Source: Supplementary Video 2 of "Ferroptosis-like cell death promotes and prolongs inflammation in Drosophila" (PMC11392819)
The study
The authors damage the ventral epithelium of living Drosophila embryos, either by wounding it or by irradiating single cells, and film the dying cells and the macrophages lying just beneath the epithelium.

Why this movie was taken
It is part of the basic description of single-cell damage. One epithelial cell was targeted with a 405 nm laser (about 40–60 s). Green is lifeact-GFP, an actin marker expressed in macrophages. White is far-red annexin V, a dye that labels dying cells, injected beforehand into the space outside the epithelium. The epithelium carries mcherry-moesin, but this channel is not displayed, so the target cell's outline is not visible. Left panels: maximum z-projections. Right panels: 3D renderings. Top row: green and white together; bottom row: white alone. The first frame is marked Pre-UV; after that the clock shows minutes:seconds, to 35:00. Spinning disc confocal. Scale bar 10 µm.

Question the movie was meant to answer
After one epithelial cell is irradiated, what happens to the annexin V signal over time, and how, if at all, do the nearby macrophages behave towards that cell?

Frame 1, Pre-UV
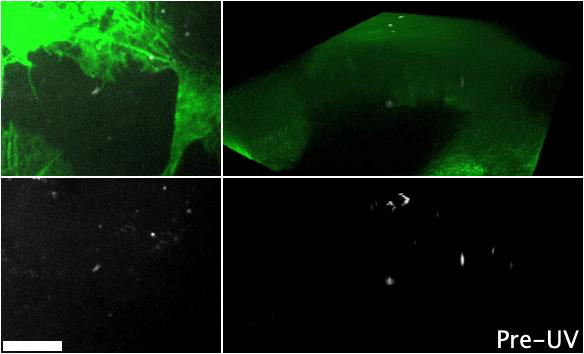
The epithelium and the macrophages patrolling its inner face form a surveillance system for cell death. A healthy epithelial cell keeps phosphatidylserine on the inner leaflet of its plasma membrane, where annexin V cannot reach it. A dying cell exposes this lipid, or ruptures and lets the dye in, so annexin V reports lost membrane asymmetry or integrity without by itself separating the two. Because the dye was injected outside the epithelium, it probably meets the outward-facing surface first, whereas macrophages approach from below. In other work, embryonic macrophages crawl on thin actin-rich lamellae, migrate to wounds and engulf apoptotic corpses. The experiment asks whether one irradiated cell is enough to draw them.

For now the tissue is at baseline. Macrophages lie spread around a gap roughly 20–25 µm wide that they have left uncovered; their lifeact-GFP shows broad lamellae stiffened by straight actin bundles, with a few fine protrusions reaching into the gap. The unseen epithelium presumably continues across it, and the target may lie there. Annexin V marks only scattered specks, with no cell-sized patch. Those overlapping macrophages could be earlier debris, perhaps engulfed, and others could be dye aggregates; they set the background for judging later labelling.

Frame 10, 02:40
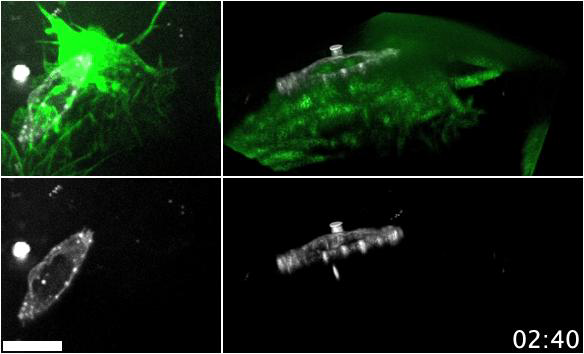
The irradiated cell is probably becoming leaky within minutes, and one macrophage responds almost as fast. Annexin V appears at about 00:40 and by 02:40 labels a spindle-shaped cell about 19 µm long. Its first label is mottled and fills the cell's ends, while an oval like the nucleus stays dark, about four times dimmer at 01:20. Surface label alone should also cover the nucleus, so the dye has probably entered and bound internal membranes. In another movie from this study, the same irradiation lets the necrosis dye SYTOX into the nucleus over similar minutes. Scrambling before rupture is still possible; necrotic cells can expose phosphatidylserine while intact (PMC10113483).

A speck over the target from 00:00 is probably a laser mark.

By 00:20–00:40 the nearest macrophage sends a lamella into the gap, then shifts its body onto one end of the target. Bright lifeact-GFP patches from about 01:40 suggest focused contact, not yet engulfment. The macrophage on the gap's opposite side instead withdraws, almost out of view by 02:40, so recruitment is not general. In wounded fly epidermis a calcium flash drives hydrogen peroxide release, which recruits macrophages (PMC3629559); a similar signal may act here. The bright annexin sphere could be drifting debris.

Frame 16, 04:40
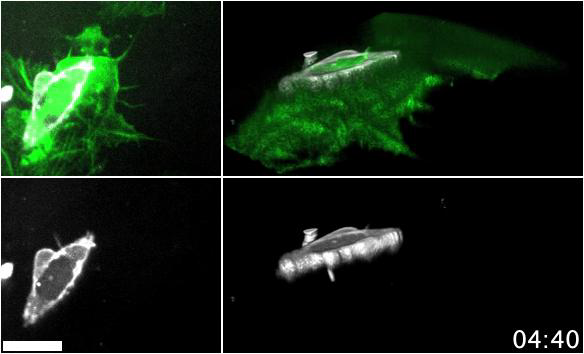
The macrophage now commits to the damaged cell. Its cell body slides along the target until lifeact-GFP fills nearly the whole annexin outline, joining the earlier contact patches. At the same time its rear pulls in and the lamella on the far side shrinks back by several micrometres, leaving spiky fibres. The cell is therefore concentrating its actin and body on the target rather than spreading generally, probably through adhesion and actin assembly there with contraction elsewhere. The projection cannot tell covering from engulfment, and the target keeps its size and position, so uptake is not shown.

The target continues to deteriorate. Annexin V thickens from puncta into a nearly continuous rim with depth, and the nuclear region roughly doubles in brightness while staying dimmer than the cytoplasm. That fits dye continuing to leak in, though label on the overlying membrane would add to it. From about 03:20 a thin-walled bulge swells from one flank, probably a bleb where membrane has detached from the weakened cortex. Blebbing alone occurs in both apoptosis and necrosis. The bright sphere shifts toward the target, then away, favouring loose debris.

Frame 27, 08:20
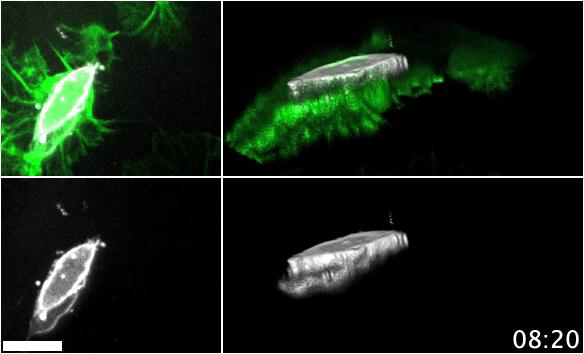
The macrophage tightens its hold on the damaged cell. Its far-side lamella collapses until lifeact-GFP closely follows the annexin outline, leaving thin, spiky fibres that are probably retraction fibres at remaining adhesions. Actin thus stays concentrated at the target, consistent with a phagocytic attempt, but this view still cannot distinguish covering from enclosure. A faint lamella, perhaps from another macrophage, now appears in the vacated area.

Most of the annexin V rise is over by about 06:00, and by 07:20 the nuclear region is nearly as bright as the cytoplasm, as expected if the dye has spread through a leaky cell. The first bulge shrinks by 05:20 and is gone by 06:00. Surviving cortical contraction could have pulled it back, but deflation or macrophage pressure could also explain this. From about 07:00 a second thin-walled bulge emerges at the opposite end, while the bright rim there shortens to about 15–16 µm. Actin lies along this bulge, so it may be a new bleb or membrane being pulled by the macrophage.

Several annexin-positive beads at the edge suggest small shed vesicles, but one is the laser mark, which has stayed still while the cell moved off it. The bright sphere leaves the field, supporting loose debris.

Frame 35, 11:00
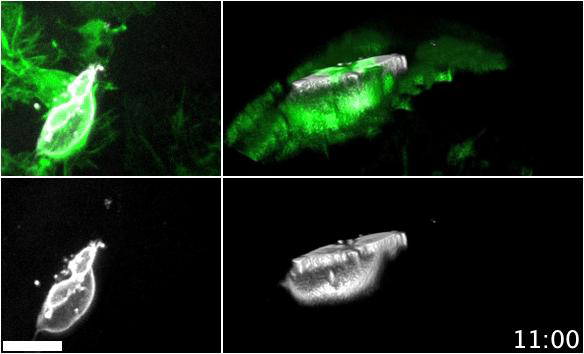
The damaged cell is probably being pushed or pulled out of the epithelial plane toward the macrophage. Its bright annexin V rim narrows from about 09:00 and pinches at the middle by 09:40, leaving two lobes joined at a waist. Meanwhile the thin-walled bulge widens along the flank until, by 11:00, it hangs beneath most of the rim's length. The whole outline keeps a nearly constant projected area of about 120 µm², so the cell is mainly changing shape, although the sac also gains depth and osmotic swelling of a leaky cell could inflate it. The rim is probably the cell's original edge, and the sac its deeper membrane.

In other epithelia, neighbours squeeze dying cells out of the layer (PMC8860846), and in fly embryos apoptotic cells mostly leave basally and are taken up by macrophages (PMC10108703). Neighbours closing in would explain the waist, but they are unlabelled here, so macrophage pulling or leftover contraction remain possible.

The macrophage withdraws more far-side fibres while lifeact-GFP follows the growing sac's wall, with a dimmer interior. That resembles a phagocytic cup, though closure is not shown. Annexin-positive beads gather beside the waist, suggesting membrane shedding.

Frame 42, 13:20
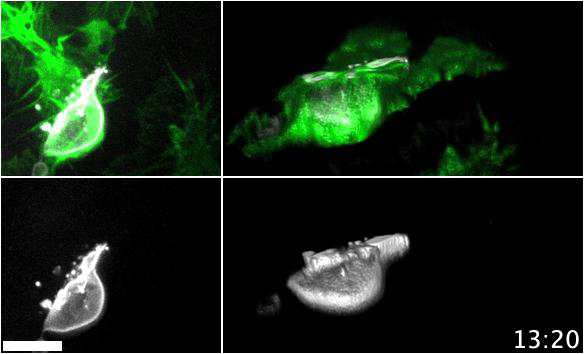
The damaged cell continues to leave the epithelial plane as its surface footprint closes. The two annexin V lobes narrow from about 3 µm to a crumpled strip, mostly by 12:20–12:40, while the sac below rounds into a body about 10 µm across. The rim loses little length, so it closes from side to side like a seam. This strengthens the case for displacement toward the macrophage; unlabelled neighbours probably squeeze in, although macrophage pulling could contribute. The sac remains joined to the strip, so the cell has not come free.

The macrophage's wrap dips along the sac's outer wall at 12:20–12:40, then lifeact-GFP returns and by 13:20 covers much of its side up to the seam, while most far-side fibres go. This looks more like a phagocytic cup, but closure is still not shown.

Annexin-positive beads persist along the seam. From about 11:20 a thin-walled vesicle comes into view beyond the sac's tip, joined to it by a thin thread by about 13:00, so it is probably membrane pinching off a drawn-out tail rather than fully shed. A second macrophage extends a spiky lamella into the nearby gap without reaching the target.

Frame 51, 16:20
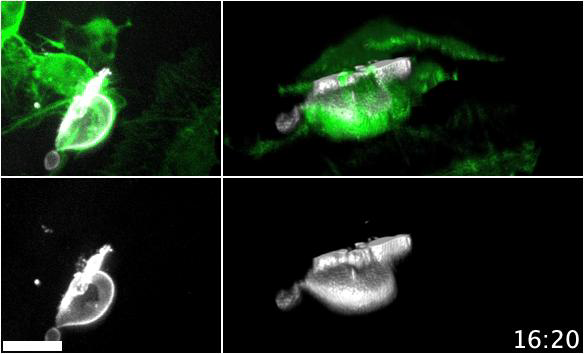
The macrophage's phagocytic cup strengthens, then partly gives way, so uptake stalls rather than completes. Lifeact-GFP spreads over most of the sac by about 15:00. The sac's free edge then dents at 15:20 beside bright actin patches, probably because actin contraction squeezes it. By 16:20 the dent has smoothed out and the actin coat is patchy, down by about a third along the outer wall, with the wall near the seam bare and most signal around the sac's deeper part. A real cup can lose actin as it closes, but this sac stays open to view and joined to the seam. That attachment to the epithelium may be what resists engulfment.

Across the seam, a macrophage body, probably of the same cell, loses its spiky fibres and rounds up, suggesting reduced adhesion or higher cortical tension.

The annexin V seam becomes a denser, deeper strip, consistent with compacted membrane. The vesicle still hangs from its thin thread and moves with the sac.

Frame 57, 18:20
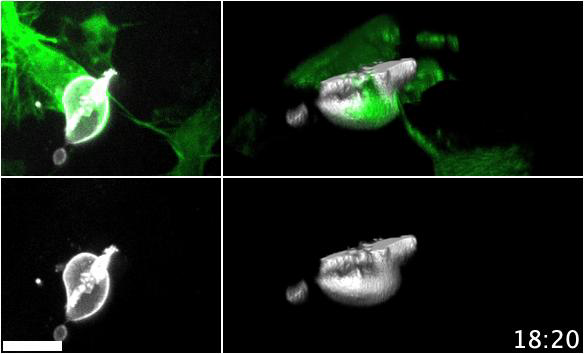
The macrophage is losing its wrap around the damaged cell while the sac shifts toward the macrophage's own body. Lifeact-GFP thins from the sac's tip and deeper wall, falling by more than half along that wall, and by 18:20 is strongest over one flank. Between 17:20 and 17:40 the annexin V-lined sac bulges abruptly across to the macrophage side of the seam, then continues more slowly while shrinking slightly on the original side. The seam barely moves, so attachment still holds the corpse. The macrophage probably pulls the soft sac under this anchor as it withdraws, although swelling, squeezing by neighbours or sudden release of a held region could also explain the jump.

Its body re-extends into a tapered shape with many spiky fibres, so the rounding I noted was temporary.

The second macrophage draws its lamella back into a compact cell, leaving a thin actin strand stretched to the target's edge from about 17:00. In other work, colliding fly macrophages briefly couple their actin through an adhesion, form a connecting fibre, then repel each other (PMC4398973). That might explain both withdrawals, but a simple retraction fibre or a probing process is also possible.

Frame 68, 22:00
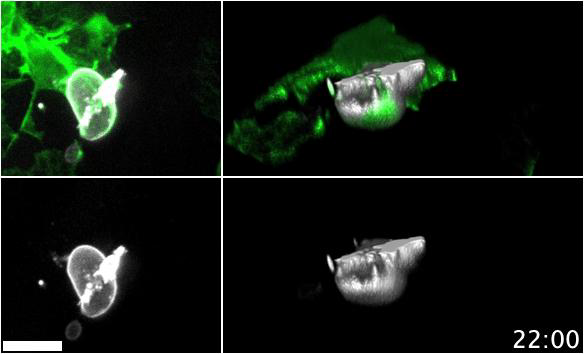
The macrophage makes a second, weak and short-lived attempt to wrap the damaged cell, then falls back to holding it on one side. Lifeact-GFP rises modestly along the sac's far wall around 20:20–20:40, then thins by 21:40–22:00 without closing over it. The main macrophage narrows into a tapered grip, and many of its spiky fibres give way to one thick actin cable by 20:20, probably bundled under tension. The annexin V-lined sac bulges further to the macrophage's side of the seam. The seam shortens from about 14 to 12 µm and by about 21:20 is separating into a larger and a smaller bright patch, linked by dimmer material; both still hold the corpse. This fits continued pulling and closure, though passive reshaping is possible.

The second macrophage's strand lets go by 18:40, and the cell leaves view. That fits repulsion or simple retraction.

Another lamella, possibly from a third macrophage, reaches the small vesicle near the sac's tip and forms a bright actin spot there by 22:00, perhaps early uptake. The vesicle's tether is no longer visible and its annexin V dims, so it has probably separated.

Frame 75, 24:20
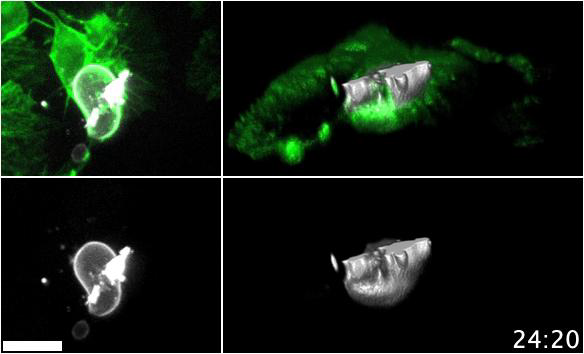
The macrophage makes a third, broader attempt to wrap the damaged cell, and this one has not yet given way. Lifeact-GFP along the sac's far wall is lowest at 22:40–23:00, then more than doubles by 24:20, forming from 23:40 a near-continuous belt around its deeper part, as if a phagocytic cup were rising from below. The wall near the annexin V seam stays bare, so closure is not shown. The repeated growth and thinning suggest that contact keeps triggering actin assembly but cannot finish around a large, still anchored corpse.

The macrophage also pulls in its long side strand and compacts its body against the sac. From 23:40 a faint, ribbed lamella fans out beyond the seam, probably its own front re-spreading, though it could be a neighbour's.

The sac changes little. Meanwhile a neighbouring macrophage spreads a broad lamella nearby without touching the target. The small vesicle keeps its one-sided actin spot but is not visibly enclosed, so my suggestion of early uptake remains unproven.

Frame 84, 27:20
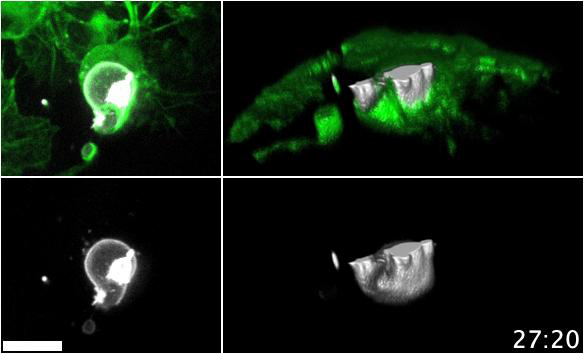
The macrophage brings its body up against the damaged cell and renews its wrap, while a much smaller piece of debris is probably engulfed nearby. By 25:00–25:40 its tapered body rounds into a cap around the sac, and its far-side lamella advances beyond the seam. That lamella then thins to fibres by 27:00, leaving a lifeact-GFP crescent along that side and around the narrowing tail of the corpse. The attempt begun near 23:00 has therefore been held longer than earlier ones, but closure is still not shown.

The annexin V sac becomes rounder and slightly shorter, and its far wall now reaches beyond the seam. The seam's larger part compacts from a strip into a patch, fitting continued closure or squeezing by the macrophage.

On the small vesicle, the actin spot spreads from about 26:20 into a near-complete ring by 27:00. This strengthens my earlier suggestion of uptake, probably through a thin process of another macrophage. A free, roughly 2–3 µm target should be easier to enclose than this large, anchored corpse.

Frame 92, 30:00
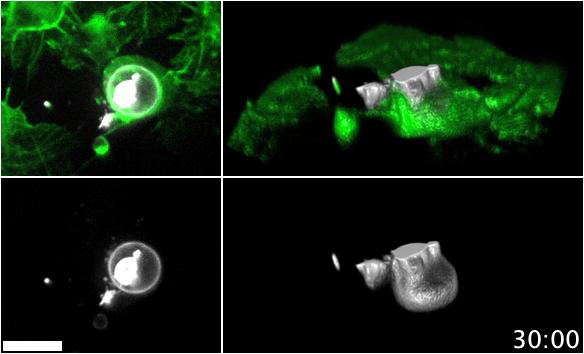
The corpse comes off one of its two anchors and rounds up, letting the macrophage wrap its deeper body more completely. From 28:20 its narrow tail draws out of the smaller seam fragment. By 29:00 the annexin V-lined sac is a smooth sphere about 9 µm across, and by 29:40 a gap separates its deep part from that fragment, though a thin bridge may remain near the surface. The sac also swings under the larger patch, and the macrophage's cap moves with it, consistent with pulling, although recoil after release could contribute.

Lifeact-GFP concentrates beneath the sac by 28:40–29:00, then encircles it in projection. The wall near the remaining patch still lacks strong actin, so this is probably a deep cup held open at the neck, not proven engulfment.

On the small vesicle, the actin ring shrinks to a one-sided cap by 29:40. Actin loss after closure could explain this, but so could a failed cup, so my earlier inference of uptake is less secure.

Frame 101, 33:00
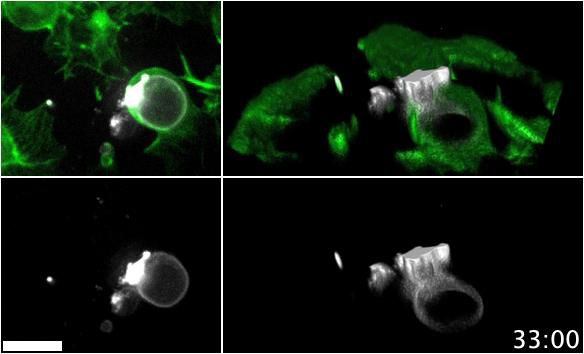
The corpse slides out from under its last anchor, probably hauled by the macrophage, and stretches the connection into a neck. The annexin V-lined sac stays about 8–9 µm wide but moves almost 5 µm toward the macrophage's side, about 2 µm of that after 32:20. The bright patch moves only about 1.5 µm, so it ends at the sac's edge. Drawing in of the surrounding lamella, leaving thick actin bundles by 33:00, suggests contractile pulling, though neighbours could also be pushing.

Lifeact-GFP narrows from a broad deep-wall patch to a strip beside the neck, as if the cup's rim is gathering there. Fission or complete enclosure is not shown. The dark opening is probably the sac's deep end leaving the imaged volume, since actin and annexin V are cut off together; rupture is unlikely. The sac's wall dims gradually as it goes deeper, so that fading need not mean annexin V loss.

The smaller seam fragment rounds into a vesicle-like body, fitting membrane released from tension. On the small vesicle, the actin ring returns by 31:00 and then breaks up, so uptake remains unresolved.

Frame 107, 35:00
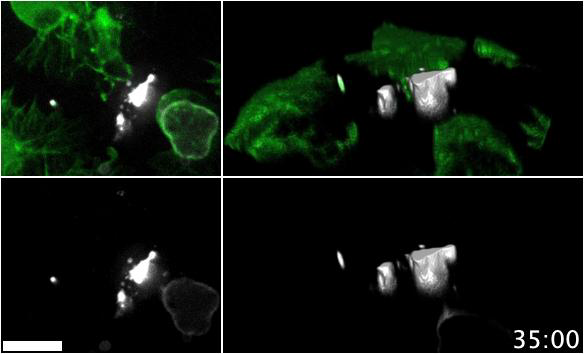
The corpse finally breaks from its anchor as the macrophage covers its exposed neck and carries the sac deeper. The annexin V neck stretches and thins at 33:20–33:40. Over the same frames lifeact-GFP rises across the formerly bare wall, and by 34:00 it forms a dome between the sac and its anchor. The anchor's underside rounds off by 34:20, and by 34:40 a clear gap separates the two, so the neck has probably broken, although an unresolved thread could remain. Pulling and the closing cup rim probably severed it together.

This is the strongest evidence for engulfment, but the sac's deep end is outside the imaged volume, so complete closure is inferred. The sac has moved about 7 µm since 33:00 and turns lobed from 34:20, suggesting lost membrane tension or squeezing by the macrophage.

A bright annexin V remnant with small beads stays behind, so uptake is partial. It descends from the first-labelled cell area, so it may hold compacted internal membranes as well as surface membrane. In another irradiated cell from this study, the SYTOX-stained nucleus stays against a similar bright patch inside the sac's outline, so here the nucleus could have gone either way. Another macrophage extends thin processes to the remnant's edge, perhaps to collect this debris.

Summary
Epithelial cells keep phosphatidylserine hidden inside their membrane, while macrophages beneath the epithelium detect and clear dying cells. Before irradiation, annexin V labels only specks. Label appears on one cell from about 00:40 and by 02:40 fills its outline except for a dark oval, probably the nucleus, which brightens later. This suggests that the cell became leaky, as in necrosis, rather than only exposing lipid at its surface. A neighbouring macrophage enters the gap by 00:20–00:40, moves onto this cell and concentrates actin there by 04:40–08:20, while another withdraws. Between 09:00 and 13:20 the cell's bright rim closes into a seam while a membrane sac bulges toward the macrophages, probably through squeezing by unlabelled neighbours, macrophage pulling, swelling, or a mixture. Actin wraps rise and thin repeatedly: one fades by 18:20, a weak one by 22:00, and a third, begun after 23:00, builds until about 29:20. The corpse leaves its smaller anchor at 28:20–29:40, is drawn into a neck by 33:00, and separates from the larger anchor by about 34:40. By 35:00 the macrophage has carried the sac several micrometres away, leaving an annexin-rich remnant.

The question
The movie answers the question clearly for this one cell, except for final engulfment. Annexin V rises from background at Pre-UV to a labelled cell by 02:40, most of the rise being over by about 06:00. It then concentrates in the seam, with a thinner wall around the sac (18:20, 27:20), and ends split between a bright remnant and a dimmer displaced sac (35:00). The macrophage approaches within a minute, stays in contact, attempts several wraps and finally removes the sac (33:00–35:00). Complete closure is inferred because the deep end leaves the imaged volume. Two other movies from the study also show annexin labelling within about two minutes of irradiation and a macrophage reaching the corpse, but in one contact comes much later, and in the other wrapping lasts over an hour and ends in fragments. Timing and outcome therefore vary, and without an unirradiated control the movie cannot identify the attracting signal.

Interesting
1. Macrophage wraps stall while the corpse stays anchored; the lasting one strengthens as an anchor releases, and the sac is carried off after the last breaks. Attachment to neighbours may limit uptake, but size could too. I am moderately confident of the timing, less of the cause. Weakening E-cadherin in the target, or severing the anchor by laser, should speed uptake.

2. The corpse divides, leaving annexin-rich material in place. This patch came from the first-labelled cell area, so it may contain internal membranes, surface membrane and even the nucleus, while the macrophage takes a large, thin-walled sac. The separation is fairly certain, the contents only a guess. A nuclear dye, junction and apical markers, and longer imaging would show what is eaten and what is left.

3. Actin around the small vesicle forms a ring by 27:00, becomes a cap by 29:40, returns by 31:00 and breaks up. This could be repeated failed cups or actin flashing on a closed phagosome. I am confident of the cycle, not its meaning. A phosphoinositide reporter, a macrophage membrane marker and a pH-sensitive corpse label would separate these.

